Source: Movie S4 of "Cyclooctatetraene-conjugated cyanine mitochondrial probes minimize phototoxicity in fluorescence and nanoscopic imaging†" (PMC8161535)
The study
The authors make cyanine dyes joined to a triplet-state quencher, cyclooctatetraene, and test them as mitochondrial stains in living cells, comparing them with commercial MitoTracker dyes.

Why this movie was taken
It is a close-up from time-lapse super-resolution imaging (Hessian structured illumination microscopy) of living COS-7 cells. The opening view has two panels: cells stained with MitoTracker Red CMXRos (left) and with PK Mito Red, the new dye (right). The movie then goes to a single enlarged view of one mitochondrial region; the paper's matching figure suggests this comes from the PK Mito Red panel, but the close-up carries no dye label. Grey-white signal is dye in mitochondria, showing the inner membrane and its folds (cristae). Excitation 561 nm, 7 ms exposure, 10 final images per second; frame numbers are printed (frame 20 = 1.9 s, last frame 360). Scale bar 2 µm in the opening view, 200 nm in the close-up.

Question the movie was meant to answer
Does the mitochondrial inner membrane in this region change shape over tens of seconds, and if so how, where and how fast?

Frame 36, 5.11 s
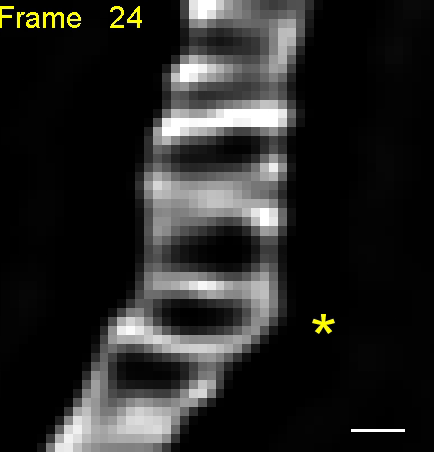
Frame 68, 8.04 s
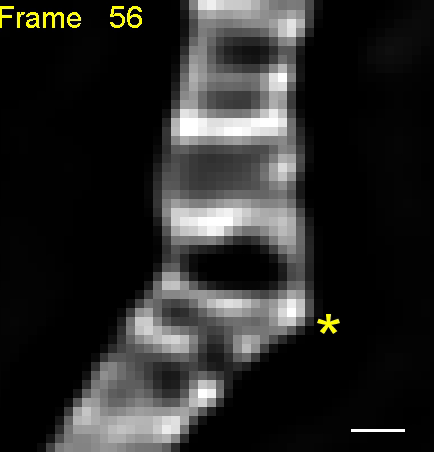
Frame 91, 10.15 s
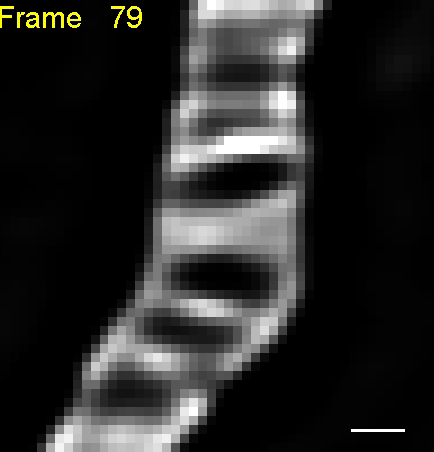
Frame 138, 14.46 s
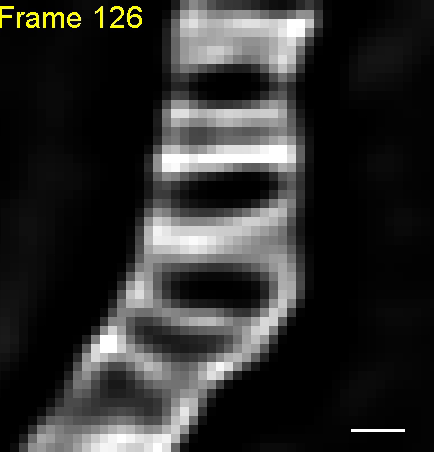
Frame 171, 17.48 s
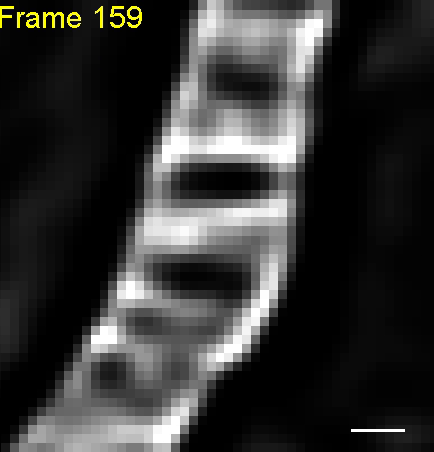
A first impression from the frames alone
One wall site is repeatedly drawn out and springs back, with a roughly 24 s gap between two active periods. Seen: the wall bows out at about the same place several times early (printed frames 21-34, 41-57, a pointed tip at 90-92, a small one at 102). It is then mostly quiet until another large excursion at 348-357. Earlier notes put the largest bow at about 0.26 µm, with growth over 0.2-1 s and collapse within 0.2-0.5 s. The opposite wall hardly moves in the middle events and follows by about half in the first and last. A concave-flanked tip that recoils fits a point pull that lets go. Established: kinesin can pull tubules from mitochondria, often at ER contacts. Inference: repeated failed attempts at tubule extension, or a tether that slips. No motor, microtubule or ER strand is visible at the tip.

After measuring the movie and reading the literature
Mitochondrion's bend is repeatedly displaced outward, then recoils
At a bend in one mitochondrion the outer wall moved out by roughly 0.1-0.26 micrometre five times in 34 seconds and fell back each time; the authors already report this as a protrusion "hot spot", and the movie does not show what causes it.

What causes the movement cannot be tested here: nothing but the mitochondrial dye is labelled, there is no perturbation, and there is one site in one cell. The shape changes themselves are real.

A long mitochondrion in a living COS-7 cell bends, and its outer wall moves out and back at the bend. Tracking finds five marked excursions, peaking at frames 33, 49-57, 91, 102 and 355. Corner height rises by about 50-160 nm against 6-8 nm frame-to-frame noise, and the largest wall displacement is about 0.26 um. On the opposite wall the same fast-excursion test finds none of 50 nm or more after the opening frames; on the outer wall one jump also occurs away from the bend, at 358-359.

The events differ. Two of five (91, 102) are local tips: the outer wall moves 85-97 nm and the opposite wall under 5 nm. Two of five (33, 355) carry the whole kink, cristae included, and in the last the opposite wall moves more than the outer one at some rows. The 41-57 bow is mixed and fades over more than a second. "One wall site drawn out and springing back" therefore describes two of the five.

The "24 s gap" holds only for sharp tips. A slow bow at about 215 is as prominent as the 102 tip. Random timing would seldom give such a gap between the sharp events (P about 0.002-0.013), but that test is post hoc, the events are not independent, and the clip was cut around them. In the full recording the bend straightens after 360 and no clear large excursion follows.

A one-sided tip that recoils in 0.1-0.2 s fits a local pull that lets go, and KIF5B is known to draw tubules from COS-7 mitochondria, mostly at ER contacts. That is inference, and none of the five events makes a tube. Jostling or buckling fits the whole-kink events at least as well. The first reader's "no ER strand" needs qualifying: a dim network, probably ER, meets the flank about 300 nm below the apex around the last event, though it does not visibly move with the apex. A dark halo hides faint structure right beside the wall.

The source paper already reports this "hot spot", with protrusions forming and vanishing several times within 30 s, shows the same frames in Fig. 4C, and suggests nanotunnels or tubulation (Fig. S8). What tracking adds is single-site detail. The finding is real, already in the paper, and of low further interest.

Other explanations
1) Jostling by microtubules, or slackening and buckling of a bent mitochondrion (about 0.35). For: opposite wall and cristae co-move in 2-3 of 5 events; microtubule motion is transmitted to mitochondrial shape in frog melanophores (PMC10008531); events end once the kink straightens. Against: does not readily give the 91 and 102 one-wall tips.
2) ER tubule or tether (about 0.15, overlaps with the above). A dim reticular network, plausibly ER but unlabelled, meets the flank about 300 nm below the apex around 325-355 and the corner at 358-371, so "no ER strand visible" needs qualifying. Against: it does not visibly move with the apex at 345-355. A dark halo hides the nearest 0.2 um and the strand is too faint at 91, so it is untestable for the early tips.
3) Light damage or swelling (about 0.1, contributor). Width in the upper row grows from about 0.53 to 0.60 um by 346-357 and area of the lower crop from 0.41 to 0.60 um2. Projected area also rises transiently in events (0.408 to 0.451 to 0.410 at 20/34/39; 0.597 to 0.629 at 346/355). Slow swelling does not predict one-sided recoil in 0.2 s.
4) Reconstruction artefact (less than 0.05): corner rises of about 50-160 nm against 6-8 nm noise; the one-frame tip at 102 is the weakest case.
5) The gap as chance or selection. Under random timing a gap this long has P about 0.004 (5 events), 0.002 (7) or 0.013 (4), so simple chance does not favour it. But the test is post hoc, events are not independent, the clip was cut by the authors around the events, and counting the slow 215 bow removes the gap. I do not claim a two-period pattern.

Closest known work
Nearest: the source paper, PMC8161535 (opened): same events, same site, same link to tubulation. Left as new are only single-site measurements: speeds, the split 2 local / 2 whole-kink / 1 mixed, and the end of events as the bend straightens.
PMC7478960 (opened): COS-7 tubules extend from tip or side, KIF5B-driven, 90% at ER contacts (n = 51). Differs: full tubules, labelled ER.
PMC10998583 (opened): tensile force draws out tubules that may retract. Differs: imposed force, long tubules.
PMC10215794 (opened): review of extension and retraction; cites Wang 2015 Cell Res, which I did not read.
PMC10008531 (opened): cytoskeleton-driven mitochondrial shape fluctuations; supports the jostling rival, different cells.

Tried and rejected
The fixed-threshold wall tracker lost the wall at dark gaps and was replaced. The first S2 tracker jumped to neighbouring structures and its numbers are discarded; the constrained one recovers the 91 and 355 tips but still has isolated errors. The whole-field excursion map shows excursions elsewhere too, including the known tip extensions, so uniqueness of the site in the cell is not claimed. Cell-fixed against mitochondrion-fixed position: inconclusive. "Two active periods": rejected as a finding, because a slow bow of comparable prominence lies in the gap. My first draft called the gap likely chance; the simulation in a check did not support that wording and it is changed. Searches for repeated failed side-wall pulls found none, in open titles and abstracts only.

